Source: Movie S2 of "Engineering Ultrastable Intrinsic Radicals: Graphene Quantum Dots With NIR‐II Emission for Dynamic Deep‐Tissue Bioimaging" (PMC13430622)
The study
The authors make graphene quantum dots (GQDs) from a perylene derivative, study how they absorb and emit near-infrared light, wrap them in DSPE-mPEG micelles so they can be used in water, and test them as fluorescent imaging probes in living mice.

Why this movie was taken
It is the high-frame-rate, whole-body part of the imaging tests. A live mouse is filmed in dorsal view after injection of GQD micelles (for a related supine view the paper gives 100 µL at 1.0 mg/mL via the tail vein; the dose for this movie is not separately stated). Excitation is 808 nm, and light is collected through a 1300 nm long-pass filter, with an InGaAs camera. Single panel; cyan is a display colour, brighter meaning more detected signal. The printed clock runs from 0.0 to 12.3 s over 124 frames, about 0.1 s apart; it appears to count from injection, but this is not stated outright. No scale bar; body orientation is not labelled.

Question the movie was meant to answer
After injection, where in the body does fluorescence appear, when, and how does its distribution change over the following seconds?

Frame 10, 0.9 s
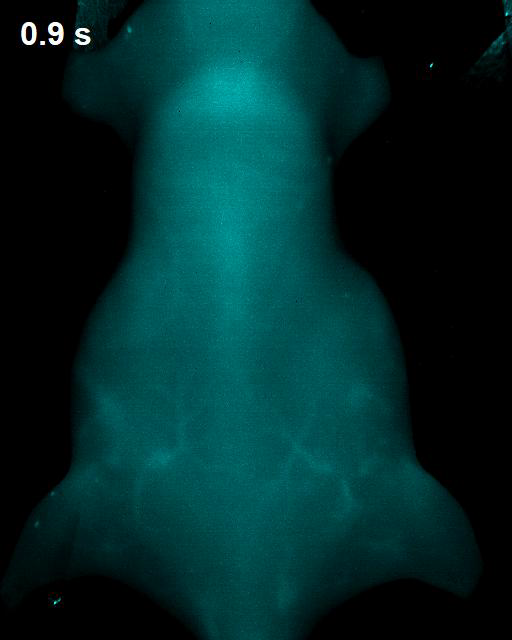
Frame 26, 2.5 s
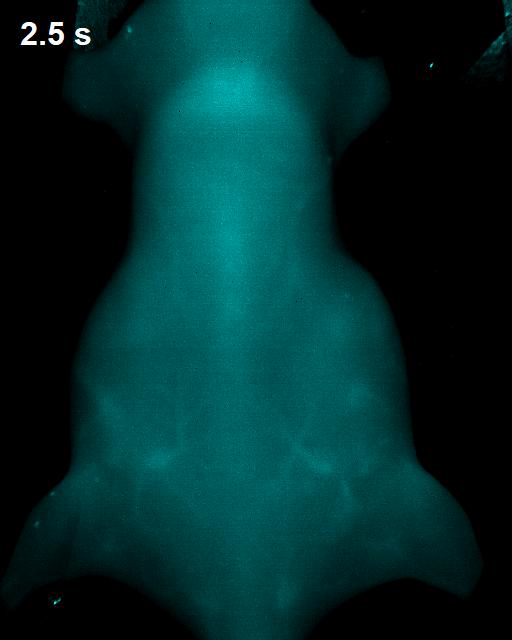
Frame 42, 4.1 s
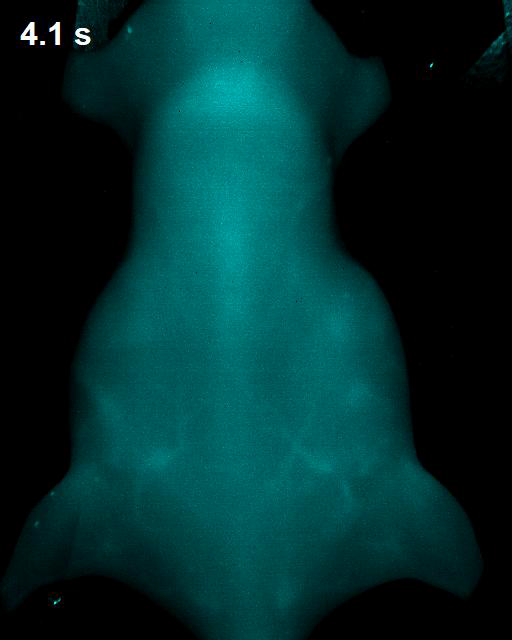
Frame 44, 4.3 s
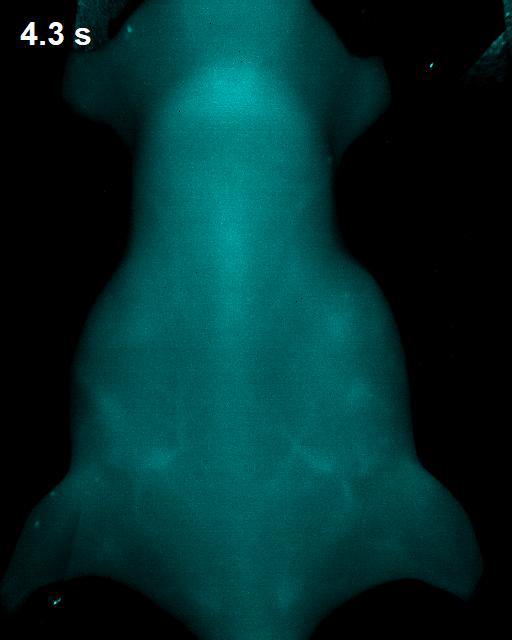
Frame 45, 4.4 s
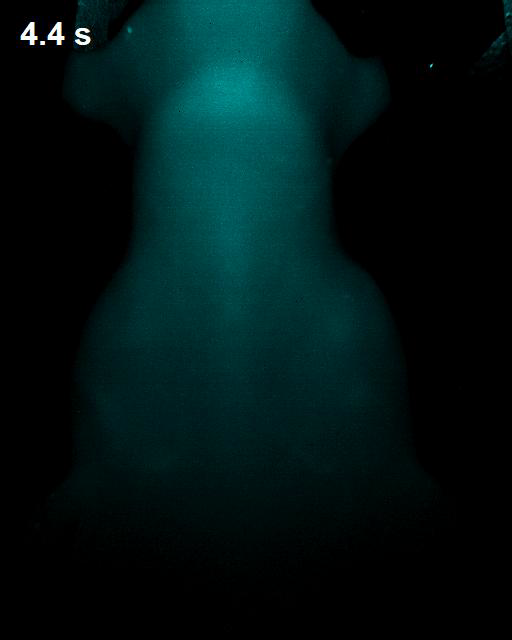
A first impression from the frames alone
One-sided abdominal organ keeps gaining tracer after the rest of the body has levelled off. Seen: the patch starts rising only after the neighbouring kidney-like area peaks. It rises after both tracer pulses and gains about 10%, 6% and 5% over successive 1.6 s intervals from 7.5 s, while chest, midline and dome are nearly flat. It sharpens into a compact core with a fainter caudal extension and shows no washout. Known: the liver receives delayed portal blood, the spleen has slow red-pulp transit, and macrophages in both can capture particles. Inference: the gain gets smaller over time, which fits slow filling of a blood pool, but a small capture component could hide under it. The compact core is small for a whole liver, so it may be only the part nearest the skin, or the spleen if the view is mirrored.

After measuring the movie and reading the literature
Liver probably keeps brightening after other organs level off
In one filmed mouse, a patch behind the ribs on one side, most likely liver, fills with tracer later than the lungs, brain, vessels and kidneys and is still brightening when the 12-second film ends; whether the liver is already trapping the particles cannot be told.

What could not be tested comes first. No organ is labelled, Figure 5f was not available, and the film cannot show whether particles are being trapped. All counts below come from one mouse in one movie; the other movie is an orbital animation.

A tracer injected into a vein reaches lungs, brain and kidneys quickly. The liver fills later, because most of its blood has first passed through gut and spleen. The movie shows that order: lungs in frame 2, brain-like dome in frame 3, then two kidney-like spots. The patch lags after 2 of 2 tracer rises, at 31 and 32% of its early level when the kidney-like spots are at 68-89%. From 7.5 s it gains 10.5, 5.3 and 3.2%, while chest, dome and midline change by about 2% or less; kidney and mirror flank still gain 1-4%. Its ratio to neighbouring tissue rises from 0.78 to 1.40, without saturation. Late movement inflates the rim but the inner core rises alike.

The rise slows once and then does not clearly slow again: 8.95, 4.53 and 5.22 grey per second, with the same pattern in five window splits. This corrects the reader's steadily shrinking gain, though chest and kidney also tick up at the end.

The organ is probably liver (85%). The image-right kidney-like spot is the more cranial one in 15 of 15 non-independent measurements, as expected for the animal's right, and the patch touches its cranial pole. Lung size agrees in the first rise but is mixed in the second. Excised liver is bright and spleen dim at 10 min; liver also leads at 6 h. Dorsal stills show a patch on that flank at 5 of 7 times, but in tumour-bearing mice. Spleen in a mirrored view remains possible (10%), since the paper names spleen and kidneys, not liver, within 10 s.

Filling or capture? An uptake term improves the fit, but improves midline as much. In held-out frames it helped with 1 of 3 inputs; both vessel inputs set it to zero. Simple late filling is therefore favoured (50%), with early retention possible (35%). The persistence for hours shows later retention only.

The printed clock may be compressed, since the lungs begin to empty within one frame (inference).

The source reports liver accumulation by 1 h. Left as new is a seconds-scale curve in one mouse: ordinary physiology, modest interest.

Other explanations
- Liver blood pool without capture, about 50%, now the leading mechanism. For: held-out prediction works with no uptake term for right-vessel input, tau 5.5 clock s. Against: chest and left-vessel inputs under-predict the tail by 1.7 and 1.35 grey.
- Liver pool plus early retention, about 35%. For and against as above.
- Spleen in a mirrored view, about 10%. For: the paper names spleen and kidneys, not liver, within 10 s; spleen is superficial with slow red pulp. Against: kidney asymmetry, dim spleen ex vivo. Figure 5f might label it and could not be checked.
- Kidney, <3%: separate spot, reaches about 70-80% of plateau in a few frames.
- Illumination or display drift, <3%: ratios to neighbour and mirror rise; specks moved only slightly and in both directions.
- Movement as main cause, <5%: rim affected, inner core rises alike.

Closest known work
Nearest opened: the source PMC13430622, same probe, liver accumulation by 1 h and bright liver at 10 min ex vivo. Left as new: only a seconds-scale filling curve in one mouse and a probable organ name.
- PMC5217965 (passages opened): contrast micro-CT in mice separates heart, kidney, liver and spleen by time course; differs: iodinated agent, 45-s infusion, images 50 s apart.
- PMC12637647 (passages opened): SWIR quantum dots, very bright liver at 1 h; no filling curve in the passages read.
- PMC9504370 (passages opened): real-time liver uptake of magnetic particles in rats, peak near 27 min.
- PMC13440192 (passages opened): silica capsules mainly in liver at 1 h; Kupffer capture.
- PMC5390945 (abstract only): arterial and portal delays in human liver MRI.
Not reachable: two papers tried by remembered id; a third id was wrong. Closed-access first-pass NIR-II work is untested.

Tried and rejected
- Retention as the leading mechanism: lowered from 60 to 35% after the held-out test and because the midline fit improved as much.
- First model fits: a check crashed; a check left one parameter frozen, apparently from 32-bit precision. Both discarded, redone in a check.
- Lung size as a left/right marker: supportive in rise 1, mixed in rise 2; now secondary to the kidney offset.
- Breathing rhythm to check the clock: no clear peak.
- Clock: lungs light in frame 2 and are already falling in frame 3 as the brain lights. That is less than about one mouse heartbeat at 0.1 s per frame, so the printed seconds may be compressed (inference); order is safer than rates.

